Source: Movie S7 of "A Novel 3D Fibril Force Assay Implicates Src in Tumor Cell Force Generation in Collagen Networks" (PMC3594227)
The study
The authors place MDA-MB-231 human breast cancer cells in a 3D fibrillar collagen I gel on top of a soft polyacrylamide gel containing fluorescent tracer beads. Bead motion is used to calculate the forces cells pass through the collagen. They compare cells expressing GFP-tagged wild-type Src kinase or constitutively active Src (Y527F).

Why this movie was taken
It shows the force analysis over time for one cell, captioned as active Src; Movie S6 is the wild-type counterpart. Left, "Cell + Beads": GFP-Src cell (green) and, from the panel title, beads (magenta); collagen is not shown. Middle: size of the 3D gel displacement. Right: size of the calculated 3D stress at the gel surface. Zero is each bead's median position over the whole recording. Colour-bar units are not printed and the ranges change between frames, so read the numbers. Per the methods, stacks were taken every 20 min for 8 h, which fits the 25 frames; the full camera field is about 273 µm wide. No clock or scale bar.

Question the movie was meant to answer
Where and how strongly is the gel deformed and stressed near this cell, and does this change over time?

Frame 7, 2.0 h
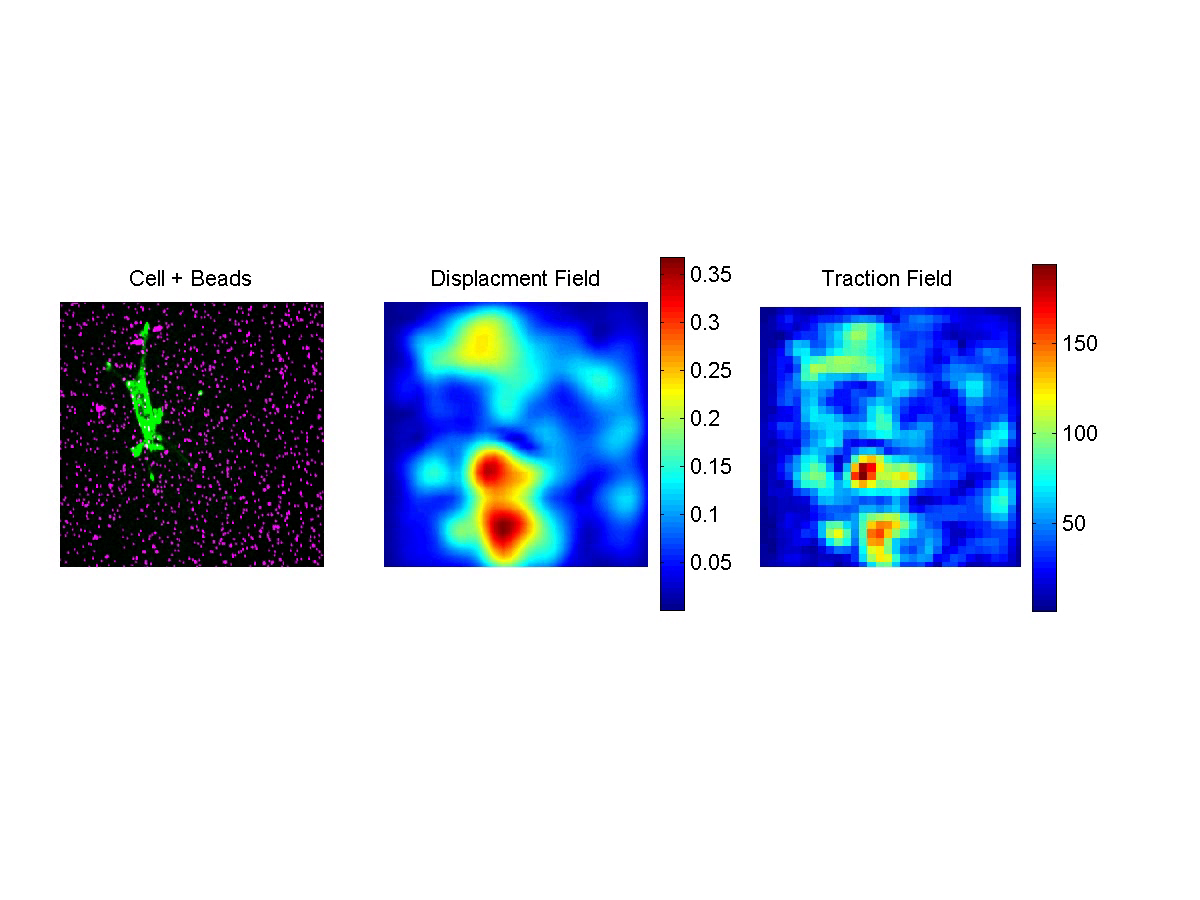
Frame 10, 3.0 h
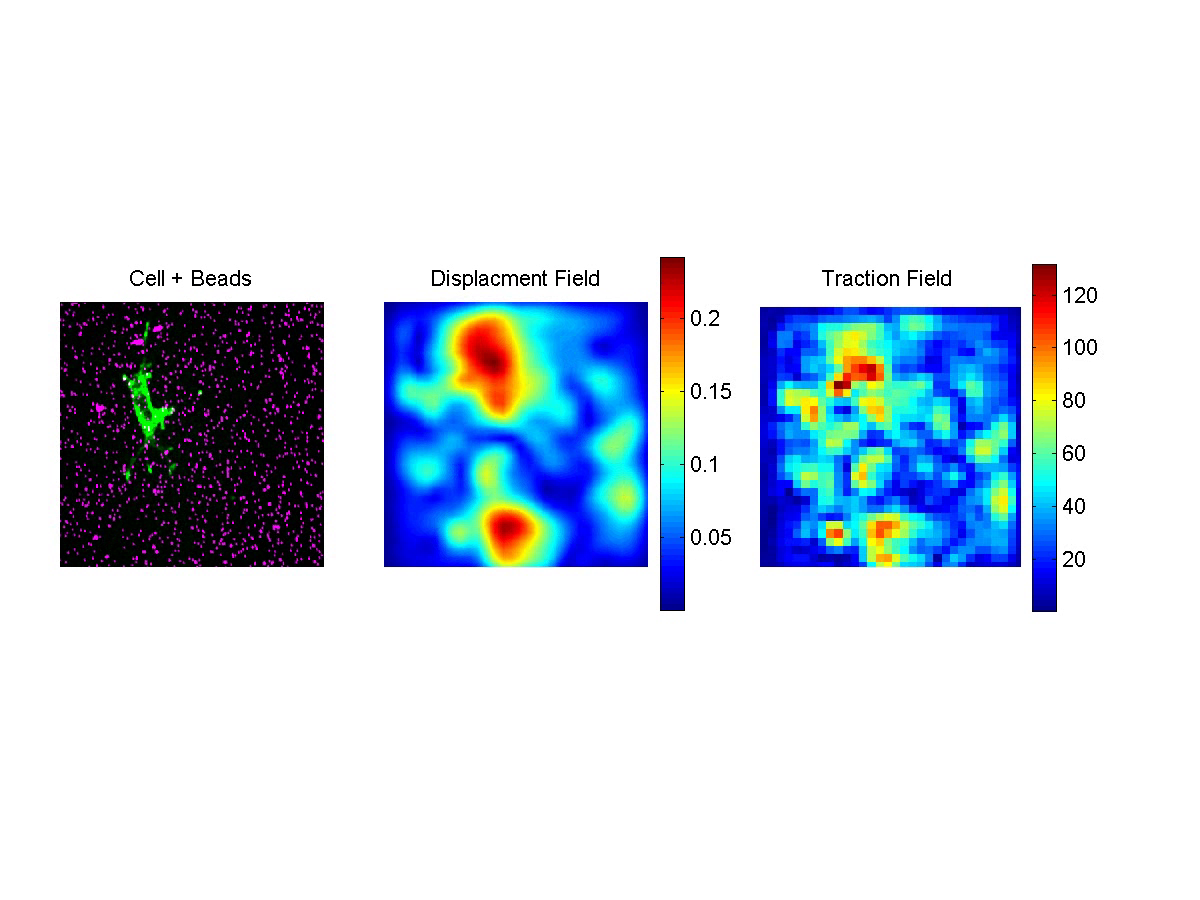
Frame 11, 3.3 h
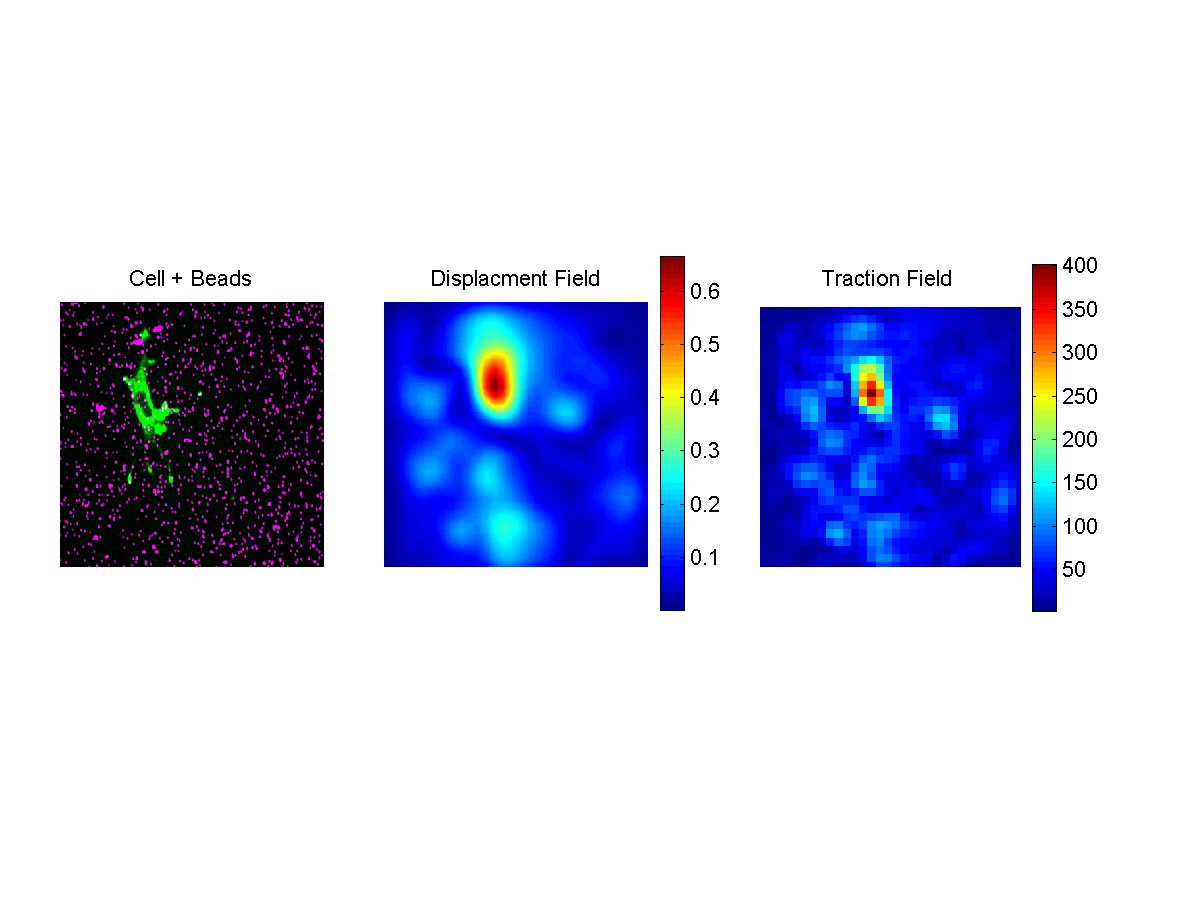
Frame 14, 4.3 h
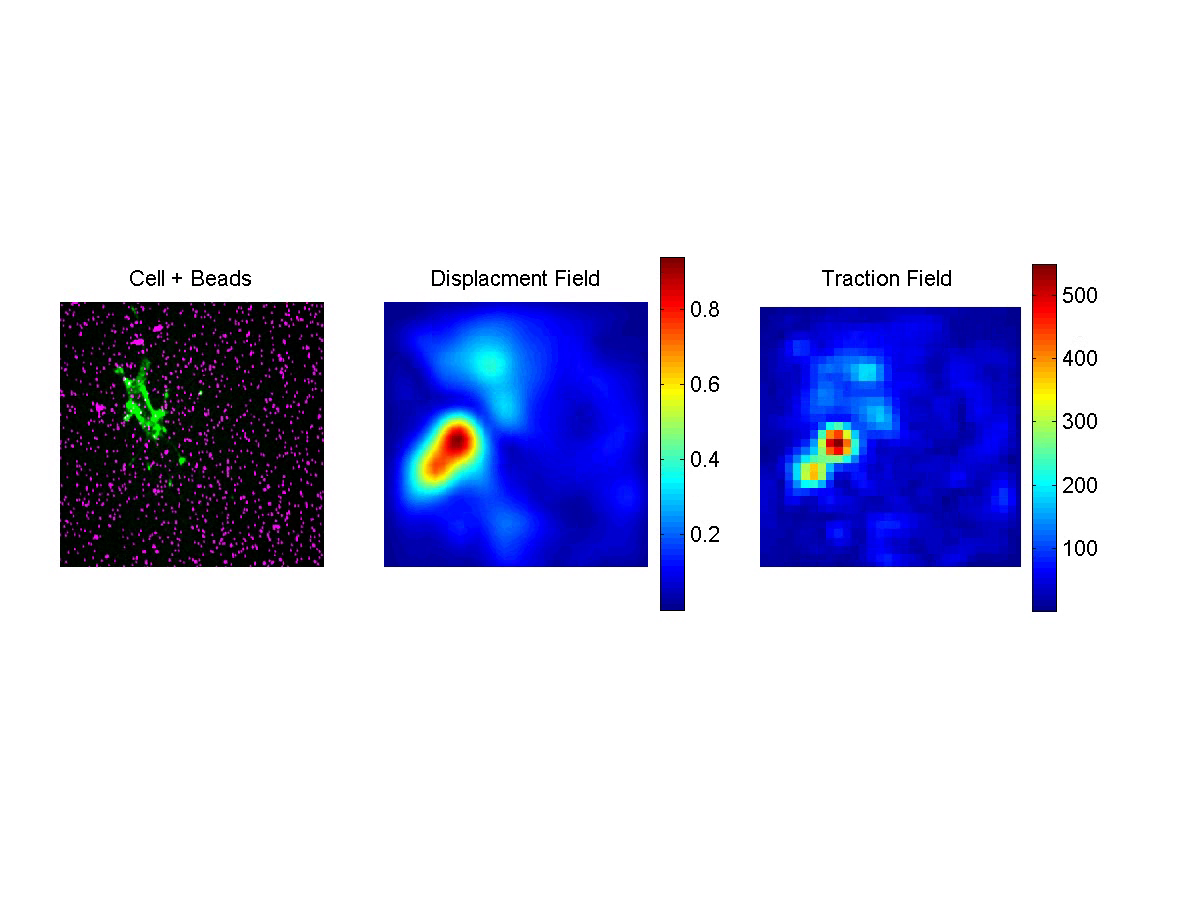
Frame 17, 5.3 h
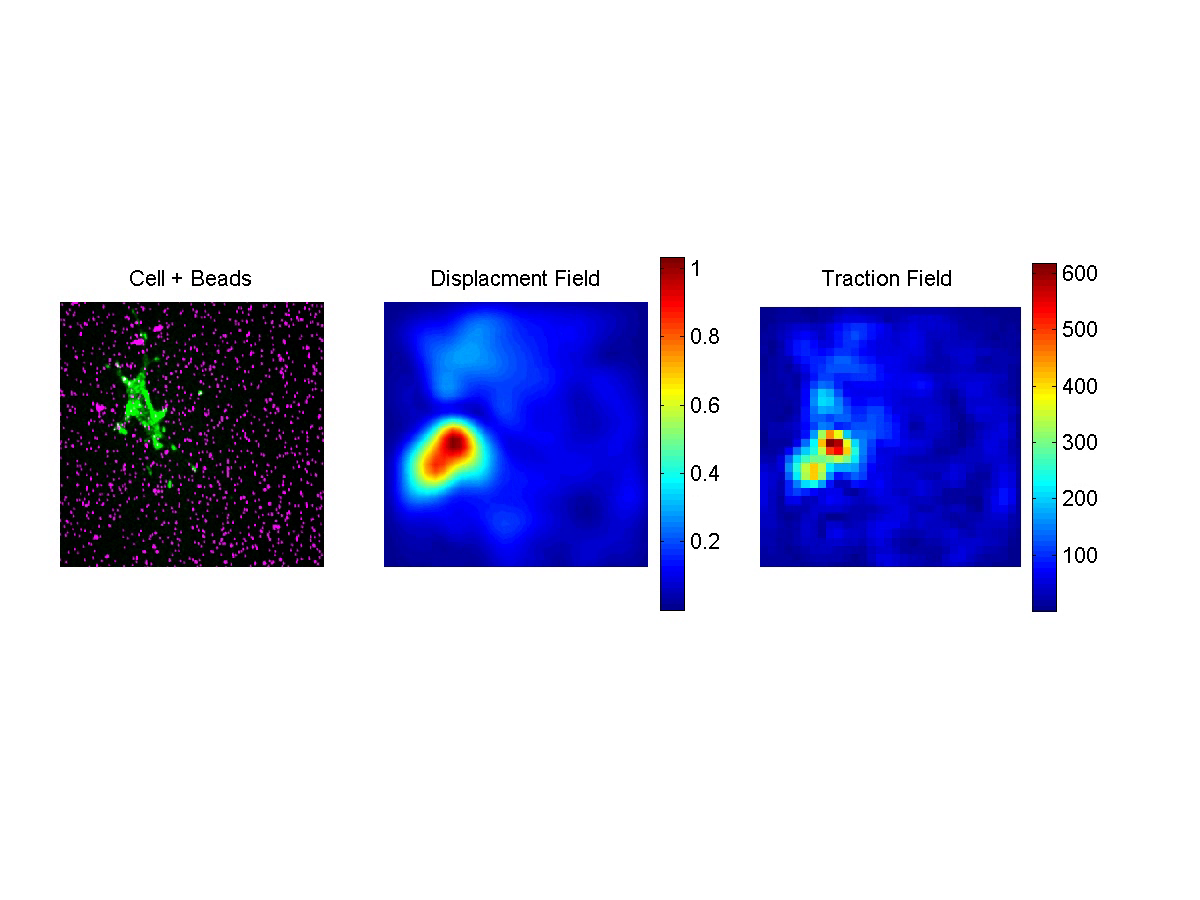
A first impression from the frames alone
Load hops among a fixed set of sites; the 'new' rear pair was already marked at 2.3 h. Seen: the three flank spots at 2.3 h lie, within about one map pixel, where the rear pair and a third flank site stand out at 4.0 h and where three weak sites remain at 7.7-8.0 h. Faint signal at two of these sites persists at 3.3-3.7 h, before the pair builds. The compact focus below the body (1.7-2.0 h) faintly returns near 3.0-3.3 h and 7.0-7.3 h. The upper flank sites of 3.3-4.0 h return from 6.0 h. Processes come and go meanwhile. This changes my earlier reading that the pair was new at 4.0 h. Inference: collagen anchor points or bundles may form a fixed wiring that the cell loads in turn, so the matrix may set where force appears and the cell sets when. Main alternative: with a median zero, sites strongly displaced for about 11 of 25 frames can leave opposite-signed ghost foci in other frames. Local bead density and the coarse map grid could also fix the positions.

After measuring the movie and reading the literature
Pulled spots beside one cell recur in place
In one breast cancer cell, three small gel patches beside it are briefly tugged at 2.3 hours and nearly the same patches are loaded again from 4 hours on, two of them in the same direction; whether collagen fixes these places was not shown, and the measuring method may help fix them.

What could not be tested comes first. There is no relaxed reference, no collagen in single planes and no replicate with good bead vectors. The one collagen test available was negative though weak, and the wild-type movie did not repeat same-direction reloading.

The first reader saw stress return to fixed places beside this active-Src cell and proposed that the matrix sets where force appears while the cell sets when.

The positions do return. In this one cell, three flank spots at 2.3 h reach 143-195 against 67-96 one frame before and after, and all three coincide within one grid cell with peaks at 4.0 h and 7.7-8.0 h. Patch correlation with 4.0 h is 0.64, above every shifted control (maximum 0.44). But frames at 1.3-1.7 h already resemble it, several sites are loaded together, and peaks move by a cell, so 'hops' overstates it. The below-body spot has one credible return of two claimed.

A median zero could make opposite-signed ghosts, so I measured bead motion in the movie itself. It reproduces the published displacement when load is strong (r 0.73-0.82) and less well at 2.3 h (0.41). At 2.3 h two of three spots move as in the later pull (cosines 0.97, 1.00); the third does not (0.13) but matches the last two frames (0.96). Neighbouring frames were the reference, so no zero is needed. Ghosts are unlikely for these three spots; elsewhere they are not excluded, and one upper-flank site returns in place with changed direction.

What fixes the places is open. Cell-free areas also keep a weak fixed pattern, and beads are about one grid step apart. Bead density and simulated narrow pulls do not explain the sites, and the uppermost spot varies separately from the lowest, but one poorly moving bead could split the lower two. 

Movie S5 is the same cell, flipped, with collagen. The flank spots lie beyond visible GFP, which suits transmission through matrix, yet they are not collagen-bright. One upper-flank spot is loaded when a process reaches it, an ordinary explanation.

Stress peaks also recur in wild-type S6 (24 of 28 frames at one site), so nothing here is shown to be specific to active Src. Figure 6 shows the same sites at about 4.0 h. Fluctuating local contraction in this cell line is known (PMC3316584).

Verdict: recurrence of nearly fixed patches is seen in one cell, same-direction in two of three; matrix wiring is an inference.

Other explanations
1. Fixed sampling or bead gain sets the positions (about 30% as main cause; probably contributes). For: the cell-free region keeps a weak fixed pattern, mean r 0.60 at lag 1 and 0.39 at lag 20; bead spacing 8.8 px is about the grid step of 8.2 px; the dip between F2 and F3 keeps nearly one ratio to F3, 0.41-0.58, at four times, as one poorly moving bead would give. Against: bead-density centiles at the sites are 0.59, 0.34, 0.18; simulated single pulls did not snap to them (median error 0.41 cell; broad pulls and the authors' own code not simulated); F1 varies separately.

2. Closeness of the cell or its processes (about 70% for E2; about 15% for F1-F3). For: E2 stress rises as GFP nears, r -0.67, Spearman -0.79; F1 leans the same way, r -0.40, Spearman -0.51; at frame 8 GFP is nearer to F1 than in frame 7 (20 versus 28 um) and to F3 (24 versus 30 um). Against: F2 r 0.03, F3 +0.72, and no GFP over F1-F3.

3. Median-zero ghosts (about 5% for F1-F3 at 2.3 h). For: the paper states a median zero. Against: same-sign, reference-free motion; fitting the displayed magnitudes puts the zero at F2/F3 near the early state, SSE 0.19 and 0.05 versus 1.64 and 0.94 for my 25-frame median. That departs from the stated median and I cannot explain it. Ghosts are not excluded at other sites or in S6.

4. Frame or registration error at 2.3 h (under 5%): remote motion 0.04-0.09 px, and F1 moves in a different direction from F2/F3.

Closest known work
Nearest opened: PMC3316584 (3D Traction Forces in Cancer Cell Invasion, passages). Same: MDA-MB-231 in collagen, time-lapse, total strain energy fluctuating about 50%, local strain-energy changes preceding turns. Different: drug-relaxed zero; the passages read do not report reloading of fixed off-cell patches. What is left as new: in one cell, three patches loaded, released and loaded again at the same place.

PMC4909212 (3D Reflectance Traction Microscopy, passages): MDA-MB-231 fields follow cell shape; bead density limits resolution. Before/after drug for the cells shown.

PMC3594227 (source, opened): same cell, sites at one time.

Search openings only, not opened: PMC5325618 (inverse traction peaks are typically overestimated) and PMC9280074 (force spread depends on network connectivity).

Eight searches returned no title or opening that reports this; full texts were not searched.

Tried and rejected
First decoding cropped panels wrongly and mis-scaled frames 8 and 20; corrected in a check. Median-referenced vectors gave misleading signs at F2/F3; replaced by early-state and neighbouring-frame differences. A check returned nothing; redone as a check. Bead-density and snapping tests did not explain the positions. Collagen motion in S5 gave no clear coupling and had no positive control. Wild-type vectors agree with their map at r 0.08-0.69 and beads under the cell are sparser, so S6 could not test direction well. Heat maps and bead panel differ by an affine fit (scale 0.95, shift -6/-12 px), so site-to-cell distances and vector sampling are uncertain by about a grid cell. Vertical motion was not recoverable.

